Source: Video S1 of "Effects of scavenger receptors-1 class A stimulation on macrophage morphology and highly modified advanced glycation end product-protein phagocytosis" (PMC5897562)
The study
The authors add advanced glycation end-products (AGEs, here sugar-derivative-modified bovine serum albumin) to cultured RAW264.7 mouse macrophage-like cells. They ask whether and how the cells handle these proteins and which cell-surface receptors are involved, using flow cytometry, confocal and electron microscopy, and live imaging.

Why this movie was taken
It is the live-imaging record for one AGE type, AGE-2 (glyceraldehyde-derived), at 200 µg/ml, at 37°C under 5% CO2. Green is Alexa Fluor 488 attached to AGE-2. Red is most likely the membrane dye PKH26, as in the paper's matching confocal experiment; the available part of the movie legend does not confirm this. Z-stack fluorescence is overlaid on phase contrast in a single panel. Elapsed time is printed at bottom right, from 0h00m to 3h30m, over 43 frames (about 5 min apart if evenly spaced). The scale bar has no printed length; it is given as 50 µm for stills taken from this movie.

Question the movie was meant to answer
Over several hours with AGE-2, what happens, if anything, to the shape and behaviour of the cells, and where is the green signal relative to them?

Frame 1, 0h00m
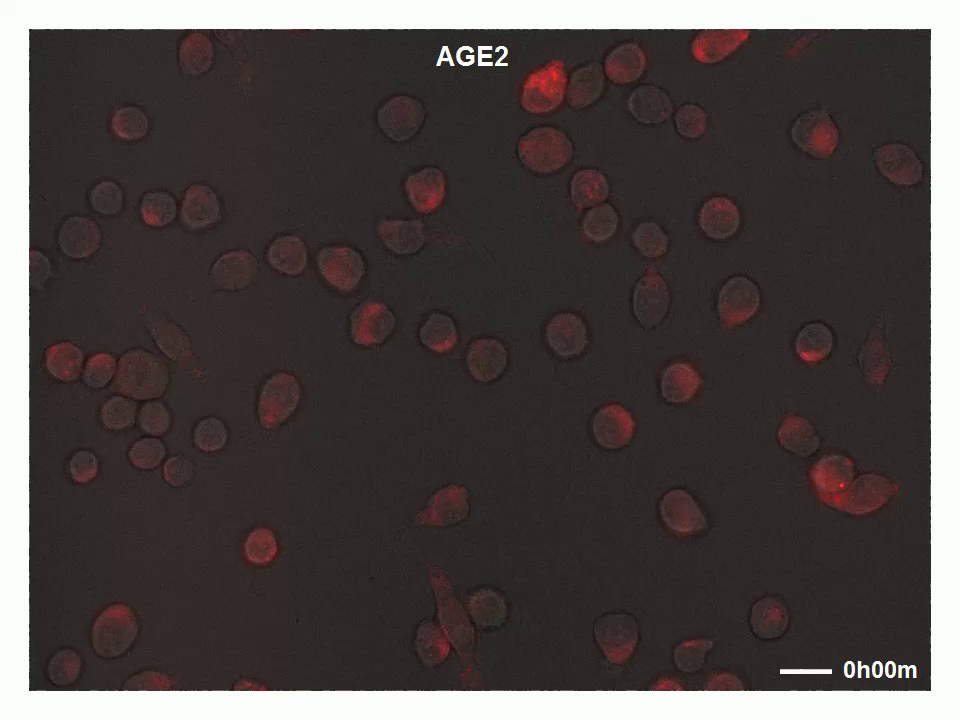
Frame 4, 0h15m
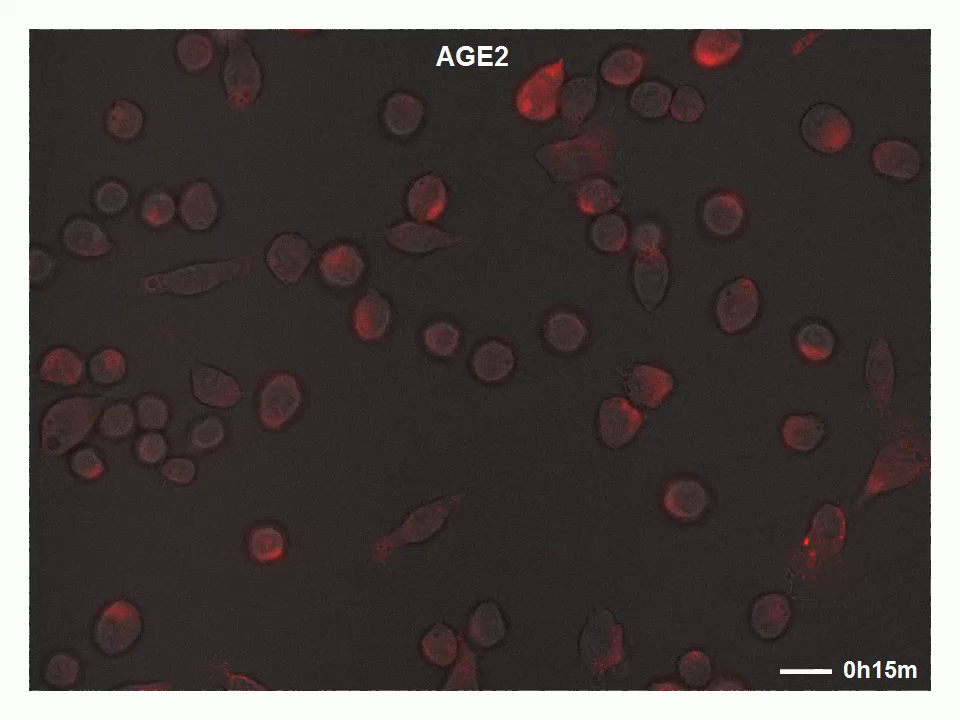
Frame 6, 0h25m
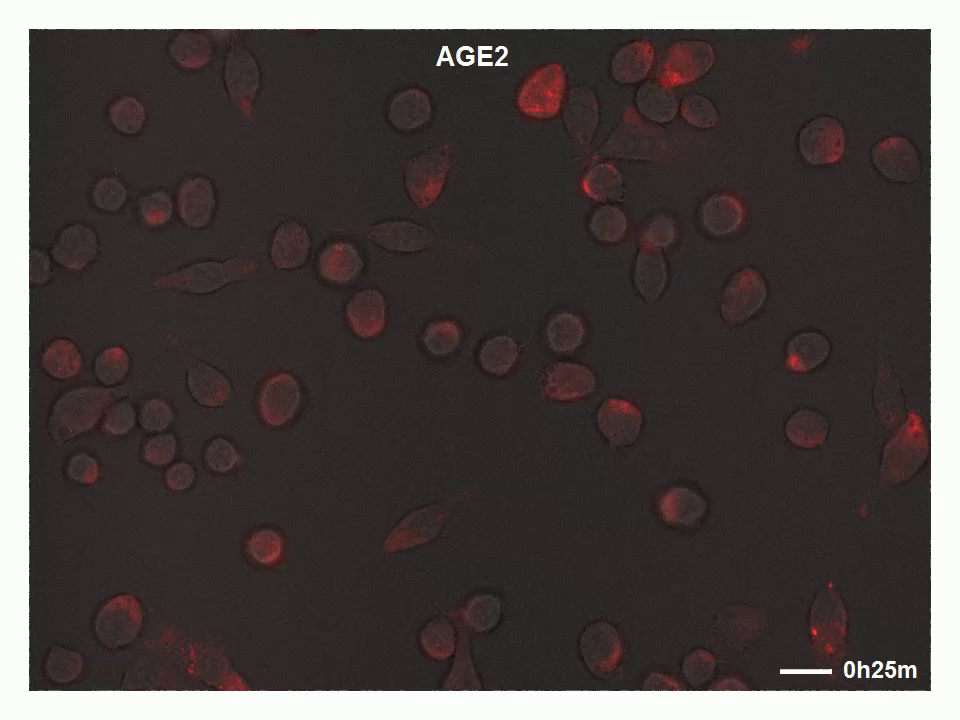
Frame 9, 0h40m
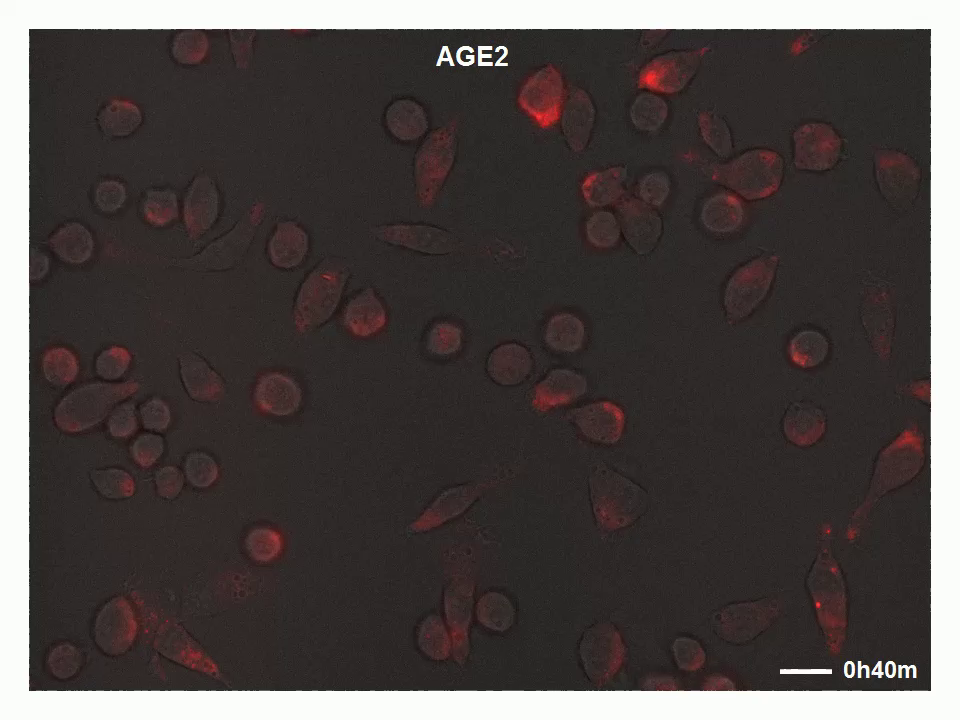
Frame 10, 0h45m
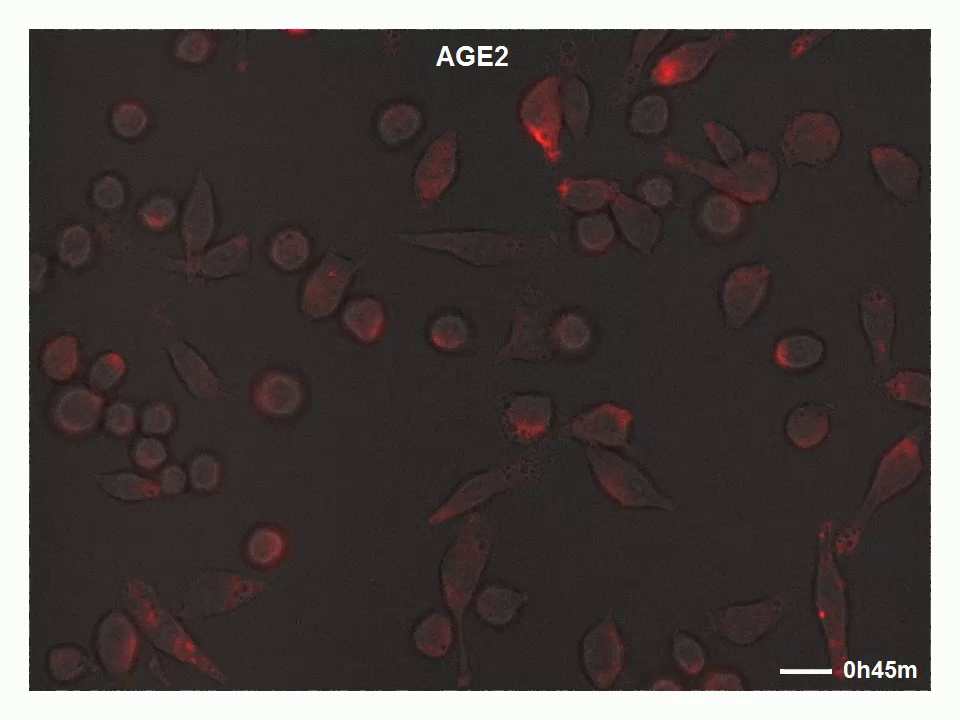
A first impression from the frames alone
Macrophages elongate and crawl about an hour before AGE-2 is detectable on them. Seen: mostly compact cells at 0h00m become a mixed population with many spindles and lacy fans by 0h45m, while the first recognisable AGE-2 patch appears at 1h10m and broad signal only near 2h20m. Inference: receptors could signal at occupancy too low to see, a minor component of the AGE-2 preparation could act, or the cells could be re-adhering after handling. Whatever the trigger, visible cargo load does not drive the first shape change. The companion AGE-3 cells, which show cargo early but mostly stay compact, point to a possible separation of uptake from motility.

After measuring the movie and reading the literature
Cells elongate before the green becomes visible
In one movie, freshly plated macrophages stretch out within about 45 minutes, before green cargo shows, but the display probably hides weak green and the paper's flow cytometry finds cargo on similar cells by 10 minutes, so the movie cannot show that shape changes before cargo arrives.

Two tests that would decide this could not be run: raw green images with a known black level, and a BSA or vehicle time-lapse. Causes below are therefore inferred.

The reader's description stands in one movie. In the AGE-2 movie a compact population becomes mixed: aspect ratio above 1.7 in about 11 of 126 cell-frames at the start and about 44 of 129 at 0h45-0h55. Convincing green is first on one cell at 1h15 and broad after two hours. "Crawling" changes only modestly, and AGE-3 cells move as much.

What is not supported is the step from "no green visible" to "visible cargo load does not drive the shape change". Labelled AGE-2 was added before the dish reached the stage, yet the medium sits on a flat floor for two hours. A veil then rises, first in the field centre (140 min), then outward (150, 170 min), never at the edge. I read this as uneven illumination with a black level subtracted. This does not explain why the veil rises at all, nor why AGE-3 medium stays flat, and cell-level onset is not strictly radial. The paper gives an independent check in other dishes: AGE-2 uptake is significant by flow at 10 minutes, though only a few per cent of the 4 h value, and reaches roughly 40% of it at one hour. The movie shows essentially none around then. The reader's own refutation condition, a more sensitive detector finding AGE-2 early, is met in parallel cells, not in these.

The early elongation has an ordinary candidate. Cells had been seeded for one hour, when newly plated cells generally still spread and polarise. Spindles also occur with BSA in Supplementary Fig. S3 and Fig. 6b, and with fucoidan (by eye). Against this, BSA cells in Fig. 2 are mostly round while AGE-2 cells are not, and AGE-3 cells stay compact: about 21 of 153 cell-frames above 1.7 at the same time. An AGE-2 effect on shape, as the authors claim, remains open at about one in three; plating is about even odds.

Elongated late cells are not greener than round ones in either movie (rho -0.19 and -0.29), but repeated views and cell thickness weaken that, and it does not test a low-dose trigger.

The paper reports elongation and prints stills showing the order without remark. Nothing reliable is left as new. The useful result is a caution: this overlay cannot time cargo arrival.

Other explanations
1. AGE-2 drives elongation through receptors at loads below the display floor. For: Fig. 2, authors' view, uptake by 10 min, no elongation with AGE-3. Against: BSA and fucoidan spindles; elongated late central cells are not greener (rho -0.19, 212 cell-frames, repeated views, thickness confound), though this does not test a low-dose trigger. About 35%; compatible with a display limit.
2. True separation: AGE-2 not yet at the cells (slow mixing). For: veil rises only after about 2 h. Against: veil centred on the field, no inflow front; flow shows early binding in other dishes, which were handled differently. About 5-10%.
3. Endotoxin or minor component. Against: reported 1.2 pg/ml at 100 ug/ml AGE. Untested here. About 5%.
4. The late veil is out-of-focus light, autofluorescence or display auto-scaling rather than medium dye. Cannot be separated in an 8-bit overlay; any of these also makes green timing unreliable.
5. Dish or batch difference between the AGE-2 and AGE-3 movies: one dish each, untestable.

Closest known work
Nearest: PMC5897562 (source, opened): same cells, AGE-2 elongation, and uptake from 10 min by flow. Left as new: only the remark on displayed order in one movie, which is not a reliable biological order.
PMC7833212 (opened, keyword passages): same group, AGE-3 and LPS uptake in RAW264.7 after the same 1 h attachment; my keywords returned no passage on shape.
PMC4774960 (opened, keyword passages): class A scavenger receptor mediates attachment (30 min) and spreading (2 h) of mouse peritoneal macrophages on cleaved collagen; substrate-bound ligand, different cells, area not spindles.
PMC6369430 (opened, keyword passages): newly plated cells lag, spread, then polarise on stiff substrates; not RAW264.7, no AGE.
PMC3637127 (not opened, abstract opening seen): AGEs promote Ana-1 macrophage migration via RAGE and heparanase; not early shape versus cargo.
Six searches found no paper timing shape against AGE cargo in single cells; this is not proof that none exists.

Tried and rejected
Segmentations in a check (shape part) returned no cells because the white frame was filled; a check worked on the main movie but failed on many AGE-3 frames; only a check is used for shape. A check gives the same AGE-2 trend (ratio >1.7: 0.12 in frame 1, 0.28-0.31 in frames 9-11).
Splices or repeats: frame differences even at 3.3-4.0, none found. Red steady at 8.9-9.9, so no bleaching or exposure step in red explains the order. High-gain green view was uninformative: phase contrast dominates the overlay.
Onset formula in a check is invalid for AGE-3: it returns 115, 85, 85, 70 min, like AGE-2, because its frames 1-8 baseline already contains signal. The raw AGE-3 values show the early rise (centre 98th percentile 3.6 in frame 1, 6.5 in frame 3, 11.0 in frame 4, against 2.6, 2.0, 2.1 in AGE-2 frames 1, 3, 4 [frame labels are the 1st, 3rd and 4th entries]; a large patch may weigh on this small zone). So the measure is not blind, and AGE-2 and AGE-3 differ in display, dye signal or biology.
Positional inflow of AGE-2: no front seen.

